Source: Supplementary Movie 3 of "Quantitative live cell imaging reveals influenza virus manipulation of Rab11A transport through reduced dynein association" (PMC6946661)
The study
The authors use fast dual-view light-sheet microscopy (diSPIM) to track Rab11A, a small GTPase that marks recycling endosomes, and influenza virus RNA-protein complexes in living human lung epithelial cells (A549). They test how cytoskeletal drugs and viral infection affect the movement.

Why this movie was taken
It is the vehicle control for the drug experiments. Uninfected A549 cells stably expressing GFP-Rab11A (white) were incubated for 4 h with DMSO, the solvent for the drugs, then imaged live at 37 °C. Companion movies show cells treated with nocodazole (depolymerizes microtubules) or latrunculin A (depolymerizes actin). The two light-sheet views are fused and deconvolved into one volume with about 330 nm resolution; single-color volumes were taken about 0.7 s apart. One panel; the white outline marks the coverslip plane. Whether the viewing angle changes during the movie is not stated. The printed clock runs from 0 to 416.825 s. Scale bar 5 µm.

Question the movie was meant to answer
Without cytoskeletal drugs, where in the cell are the GFP-Rab11A puncta, and how, if at all, do they move?

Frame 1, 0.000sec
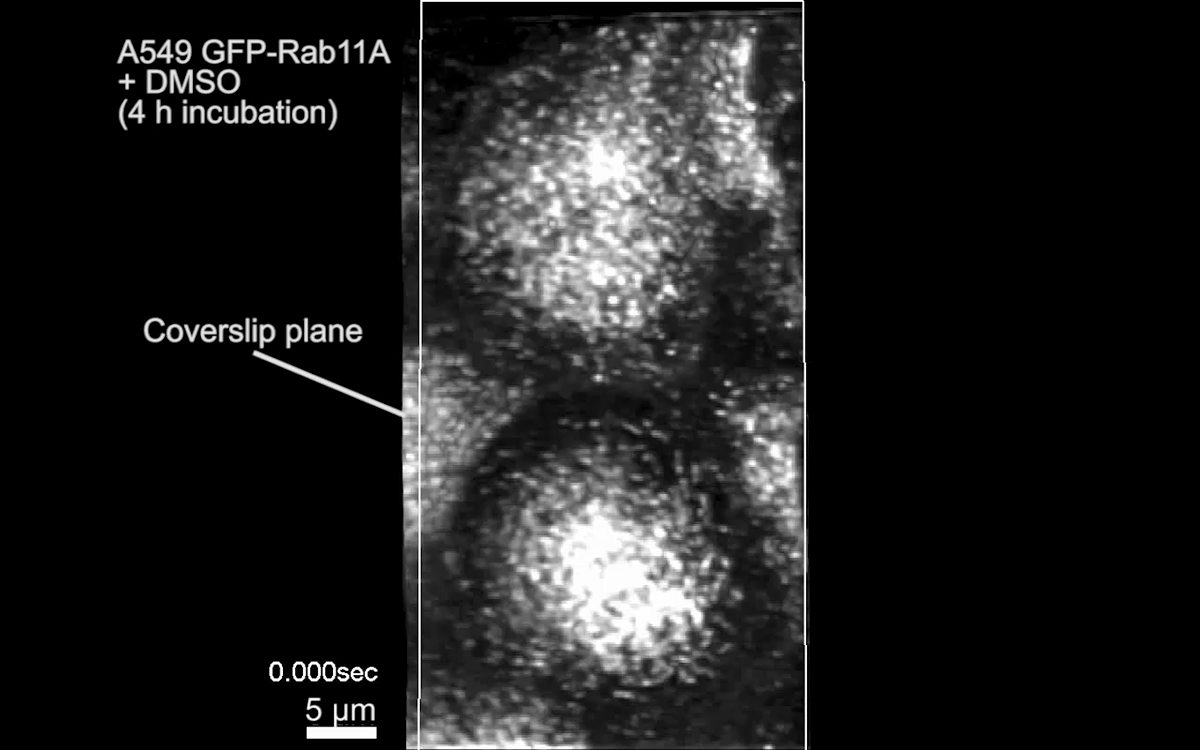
Rab11A is the small GTPase that, in its GTP-bound form, sits on recycling endosomes and recruits the effectors that link them to motors. Work in other cells shows these membranes gathering near the microtubule-organizing centre and sending carriers out to return receptors and lipids to the plasma membrane. Dynein and kinesins move them over long distances on microtubules, while myosin V can bind Rab11 through FIP2 and work on cortical actin. Influenza RNA-protein complexes use this Rab11A pathway, so these uninfected, DMSO-treated A549 cells supply the baseline with both tracks intact.

The cells begin with a large, dispersed population of Rab11A endosomes. Two cells are seen almost whole, with parts of neighbours around them. In each, puncta crowd the central region, most densely in the lower cell, and thin out to separate spots toward the margins. That fits a perinuclear recycling compartment feeding a peripheral pool, although the thicker cell centre would also stack more puncta along the line of sight, and no nucleus or centrosome is marked. Some peripheral structures between the two cells are short and elongated; they could be tubular carriers, neighbouring vesicles or endosomes that moved during acquisition. A single volume cannot show whether any are travelling.

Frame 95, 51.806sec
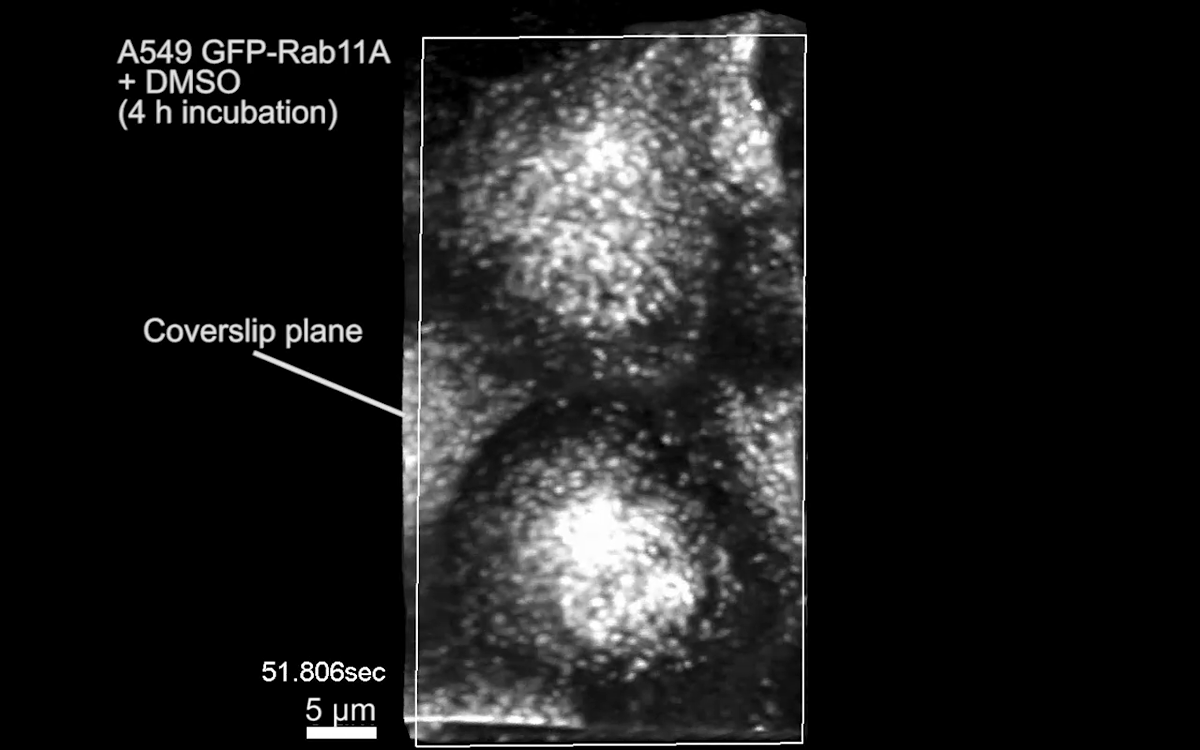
The cells keep the same overall layout of Rab11A endosomes for about 50 s: a crowded centre, densest in the lower cell, and a sparse periphery, with no net dispersal or collapse. Within it, some endosomes move in short runs while others stay put, so the pool is probably in a dynamic steady state. Over about 3 s, roughly 70% of puncta in the crowded bodies and 60% of sparse ones still have a match within 0.3 µm, against about 25% and 15% expected by chance. The pattern therefore turns over gradually. Beyond the lower cell's far margin, a few puncta can be followed from volume to volume. One goes about 2.6 µm inward between 8 and 22 s and another 2.5 µm outward between 30 and 48 s, both nearly straight at 0.14–0.18 µm/s on average, while neighbours hold their place. That fits two-way, stop-and-go transport, though no track or motor is marked.

The tilting coverslip outline shows that the view is rotating, which also rearranges puncta in projection. The dense cores' shift relative to the outline is therefore probably parallax, consistent with many endosomes lying above the coverslip in the thick cell body. Many of the short peripheral streaks noted earlier now look rounder, so they are weak evidence for tubular carriers.

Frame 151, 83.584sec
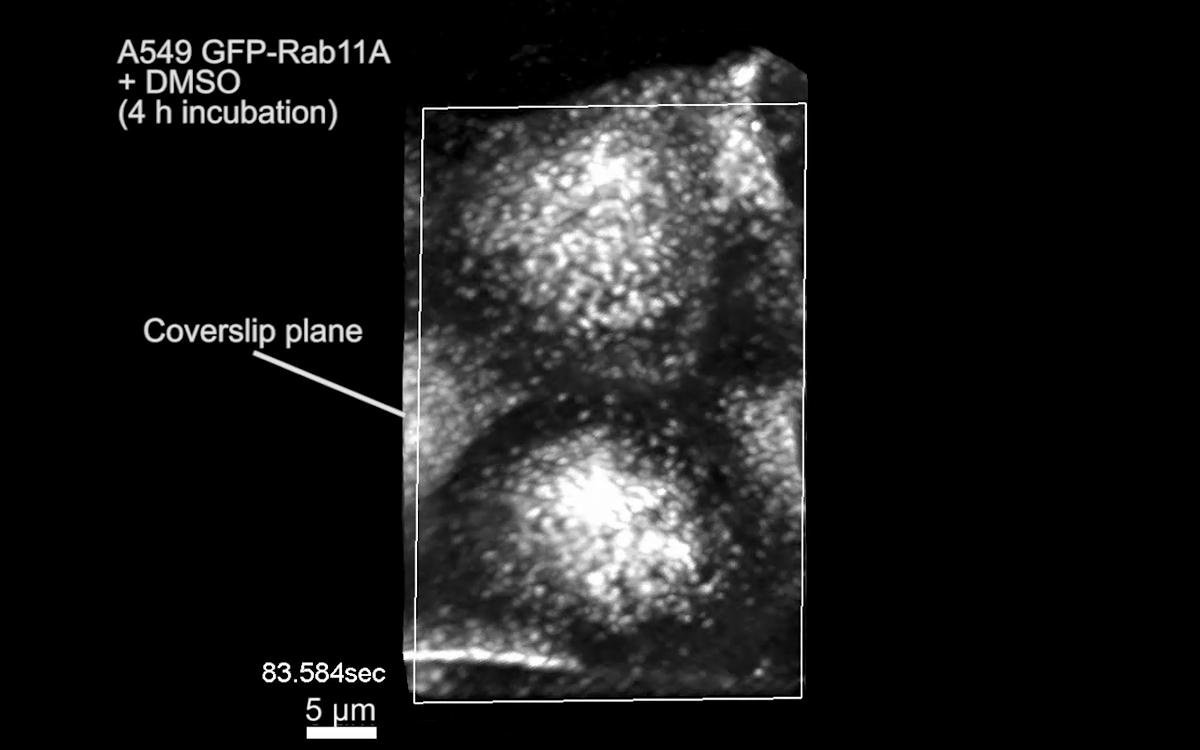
The cells still hold their Rab11A endosomes in a steady arrangement. In the lower cell, the brightest cluster and a smaller one beside it both persist for this half minute, while the separate puncta around them change gradually. Over about 3 s, roughly half of the sparse puncta still have a match within 0.3 µm, against about 15% by chance, so many pause while others leave their places. A lasting hub with changing surroundings fits endosomes gathering near a microtubule-organizing centre while others come and go. However, the centrosome is unmarked, and rotation also rearranges the puncta, so exchange between hub and periphery remains an inference.

The rotation gives better evidence for depth. As the coverslip outline foreshortens, both cells' dense cores shift the same way relative to it, and endosomes of the upper cell and its neighbour now project beyond its far edge. This supports the earlier parallax reading: much of the pool sits above the coverslip, in the cell body. The sharper bright line near the lower edge is probably a neighbour's margin or the volume boundary seen more edge-on, not new Rab11A recruitment.

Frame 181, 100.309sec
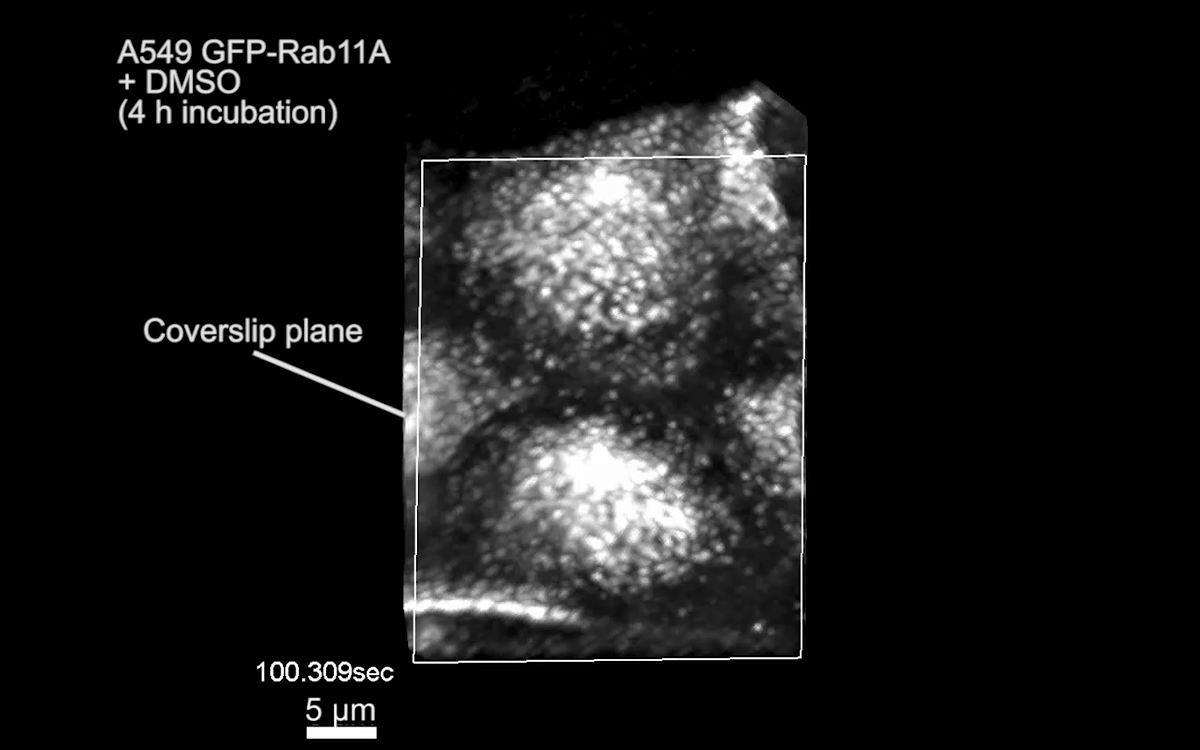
The cells still hold the same Rab11A distribution, and endosomes within it mix pausing with movement. After about 3 s, roughly 70% of puncta in the crowded bodies and 56% of sparse ones still have a match within 0.3 µm once the tilt is allowed for, against about 25% and 16% by chance. Most therefore stay close to where they were over this time, and a minority move on, through short motor-driven runs, tethered jostling or both. Beside the lower cell's core, a curved structure is visible from about 87 to 92 s. It looks like a closed ring nearly 2 µm across at 88–89 s, then opens and fades. It could be a bent tubule, Rab11A membrane around a larger organelle, or neighbouring vesicles briefly aligned. Motors remain unresolved.

The hubs neither disperse nor visibly gain a surrounding cluster; their slightly tighter look fits more endosomes overlapping along the line of sight as the tilt increases. The bright line near the lower edge persists and also shifts relative to the coverslip outline, so it probably lies above the glass. Its evenly beaded look may come from sampling rather than from individual endosomes.

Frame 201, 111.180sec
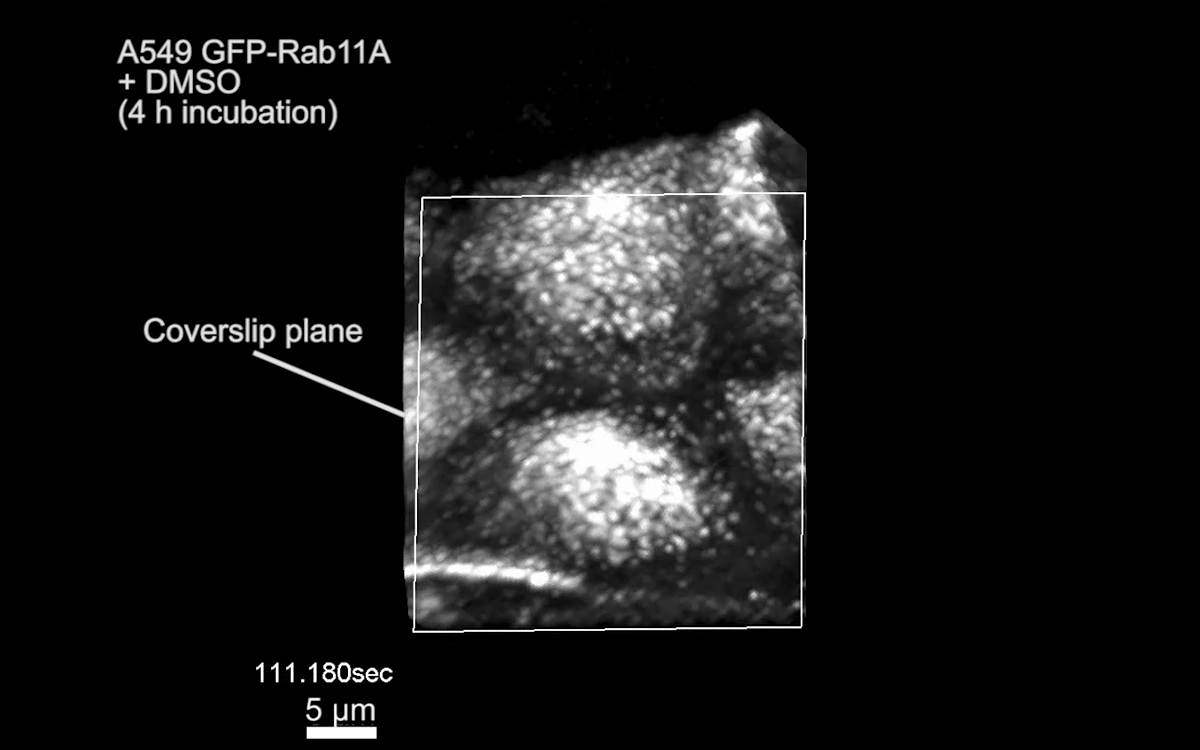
The cells keep their central Rab11A hubs while the surrounding endosomes go on rearranging, and this interval suggests that not all endosomes are equally mobile. Over about 3 s, roughly half of the sparse puncta keep a match within 0.3 µm and the rest leave their places. One isolated punctum beyond the lower cell's margin can be recognised for the full 11 s. It draws slightly farther from the near edge as that part of the coverslip foreshortens, so it sits above the glass. A brighter bead also stands out along the bright line, but that line's beading may come from sampling.

The isolated spot is probably an endosome, or small cluster, held in place, perhaps tethered to cortical actin or paused on a microtubule, although debris could look the same. Myosin Vb is thought to tether peripheral recycling endosomes to actin in other cells (PMC2533098). The spot also shows that view rotation alone need not erase a punctum's identity, which strengthens the case that much of the reshuffling is endosome movement. The lower cell's smaller cluster now looks brighter, but overlap from the steeper tilt could explain that without recruitment.

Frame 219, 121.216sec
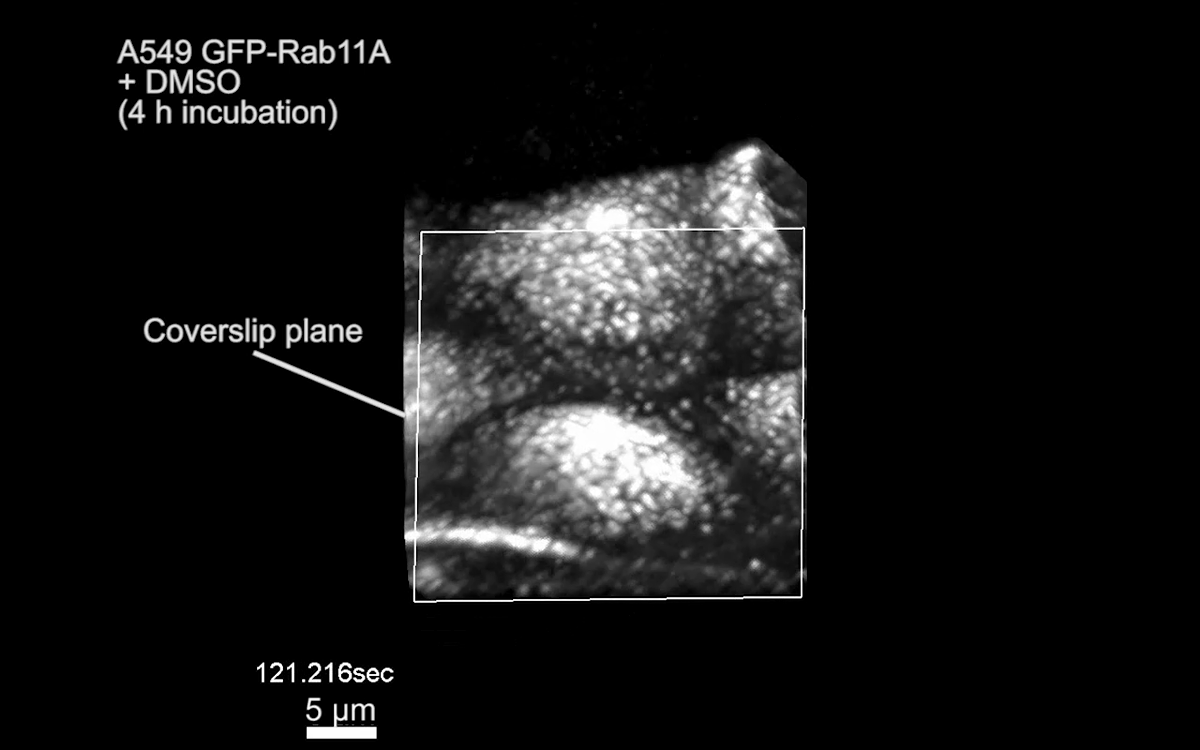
The Rab11A endosomes keep the same overall distribution, while individual endosomes seem to differ in how long they stay put. At the lower cell's margin, one bright punctum holds its place from about 113.7 to 115.4 s, then no longer stands out 2.5 s later. That fits a pause followed by a motor-driven departure, although it could also be several endosomes briefly overlapping. By contrast, the isolated punctum has now stayed in place for at least 21 s, so it is probably tethered or is debris held on the cell.

The bright bead on the line blends into its neighbours by about 118–121 s, as sampling along the line would produce. The lower cell's two clusters now run together into one bright band. The coverslip outline keeps foreshortening, so this is more likely overlap in projection than fusion or inward transport.

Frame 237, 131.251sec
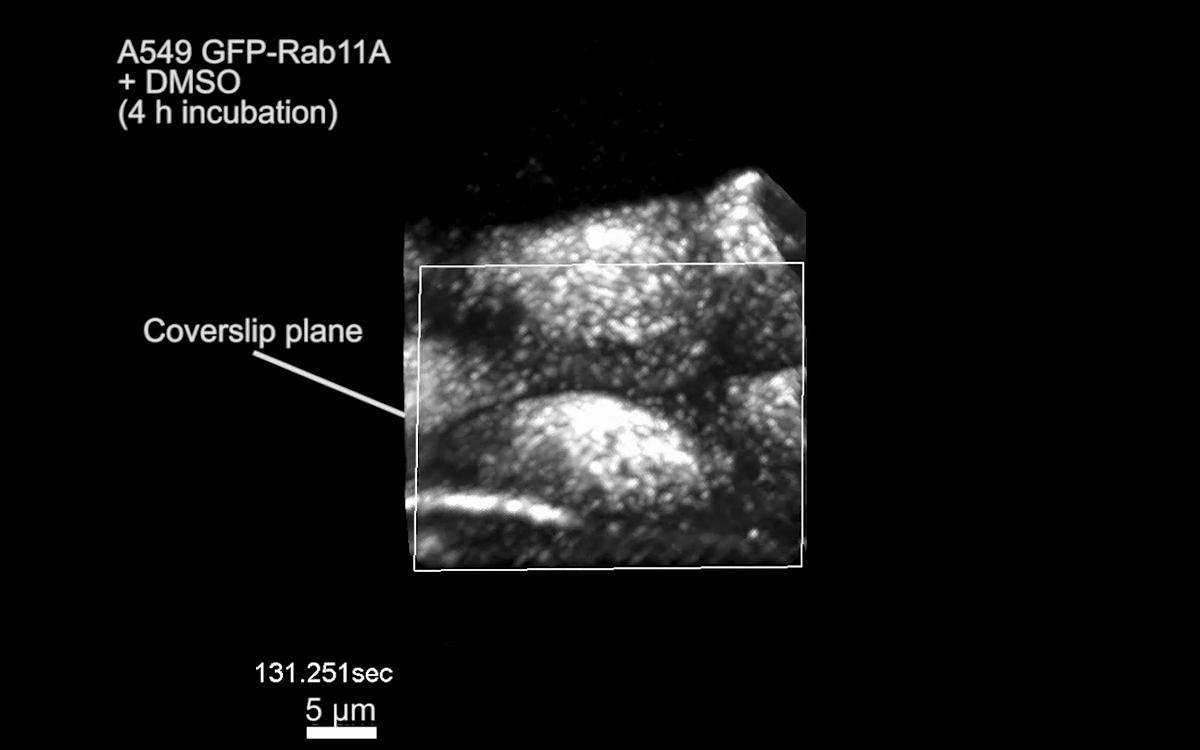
The cells keep their Rab11A endosomes spread through the cell body, and the steeper view now makes that three-dimensional layout clearer. The lower cell's population looks dome-shaped, with a smooth convex limit facing the upper cell. Endosomes therefore seem to fill the thick cell body up to near what is probably its upper surface, with no sign of a single layer at the glass. Beside the bright hub lies a dimmer pocket, more distinct from about 128 s. It could be the nucleus excluding endosomes, but it is unmarked and the pocket may simply be thinner cytoplasm.

Small puncta within and around the dome keep rearranging while the hub persists, so the steady state continues. The isolated punctum has now held its place for at least 31 s, which still fits tethering or debris. Nearly evenly spaced beads reappear along the bright line at about 127–129 s and partly merge by 131 s, so sampling probably contributes to them.

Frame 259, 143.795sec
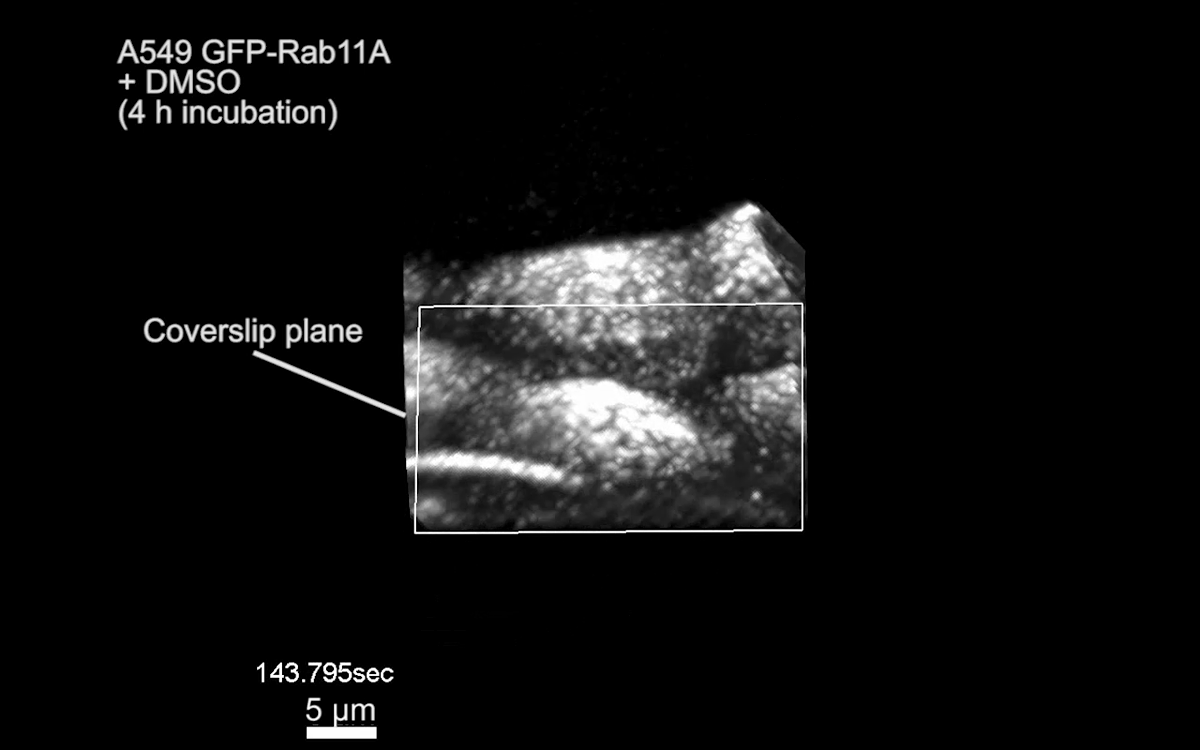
The upper cell now shows the same organisation as the lower one: a lasting bright Rab11A cluster inside a population of puncta that changes more quickly. This cluster stays recognisable throughout, near the top of the projected cell body, while about a third of the surrounding crowded puncta have no match within 0.3 µm after about 3 s. As the view tilts, the cluster moves farther beyond the coverslip's far edge, as a structure fixed about 7 µm above the glass would. Such a hub fits a perinuclear recycling compartment that keeps its place while individual endosomes move or jostle, although no centrosome or nucleus is marked.

The lower cell's dimmer pocket becomes less distinct as puncta overlap it, so it remains weak evidence for a nucleus.

The isolated punctum has persisted for at least 43 s. Its projected distance from the near edge barely shrinks while the coverslip foreshortens by roughly a quarter, so it sits some 2–3 µm above the glass. That argues against debris stuck to the coverslip and better fits a tethered endosome.

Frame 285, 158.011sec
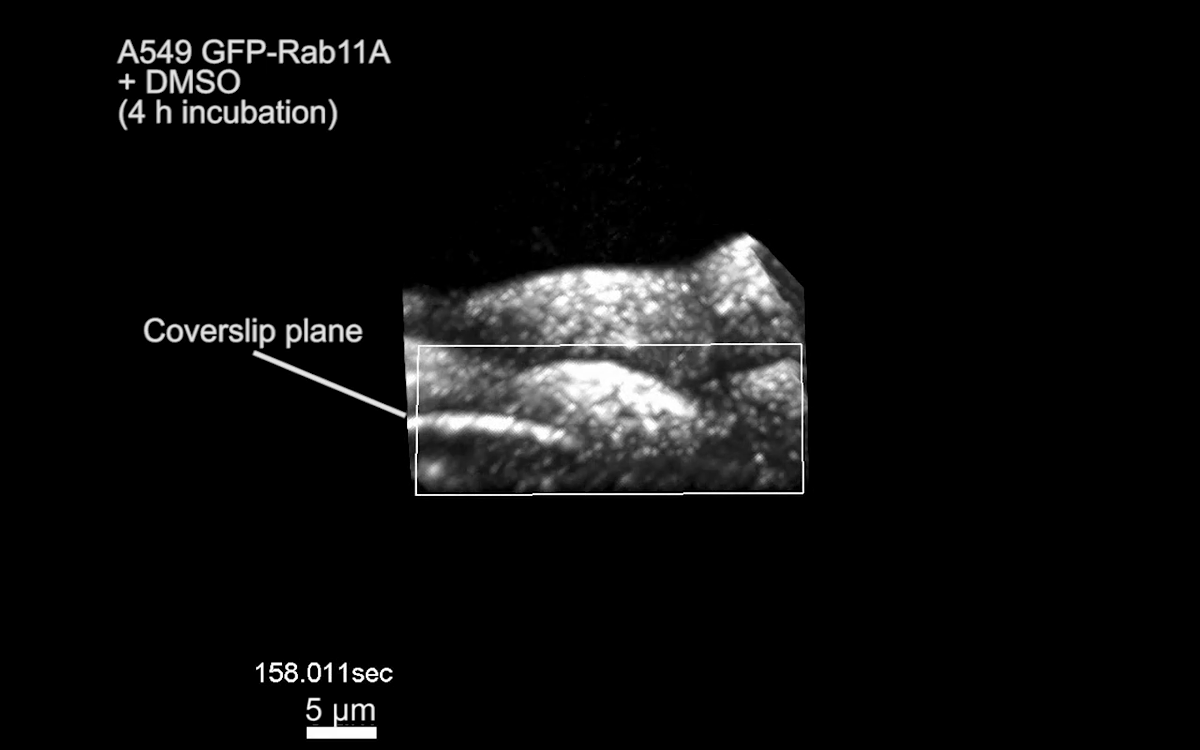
The lower cell's Rab11A hub remains in place and appears to lie high in the cell. As the view steepens, its brightest endosomes form a cap beneath the dome's convex limit, while sparser, separate puncta become visible below. This fits a recycling compartment gathered in the upper cell body, though the far side of the dome still overlaps it. Across the crowded bodies, about a third of puncta have left their places after 3 s, with no net spread or inward collapse.

The upper cell's cluster stands out less by about 154–158 s, as more endosomes line up around it in projection. Bright signal nevertheless remains where a structure fixed about 7 µm above the glass should appear, so overlap explains the loss of contrast better than dispersal. A small bright group at the base of that cell's projected population stays recognisable from about 151 s, probably paused endosomes.

The isolated punctum has persisted for at least 57 s. Its distance from the near edge barely changes as the coverslip foreshortens by another third, supporting a position above the glass and probably tethering.

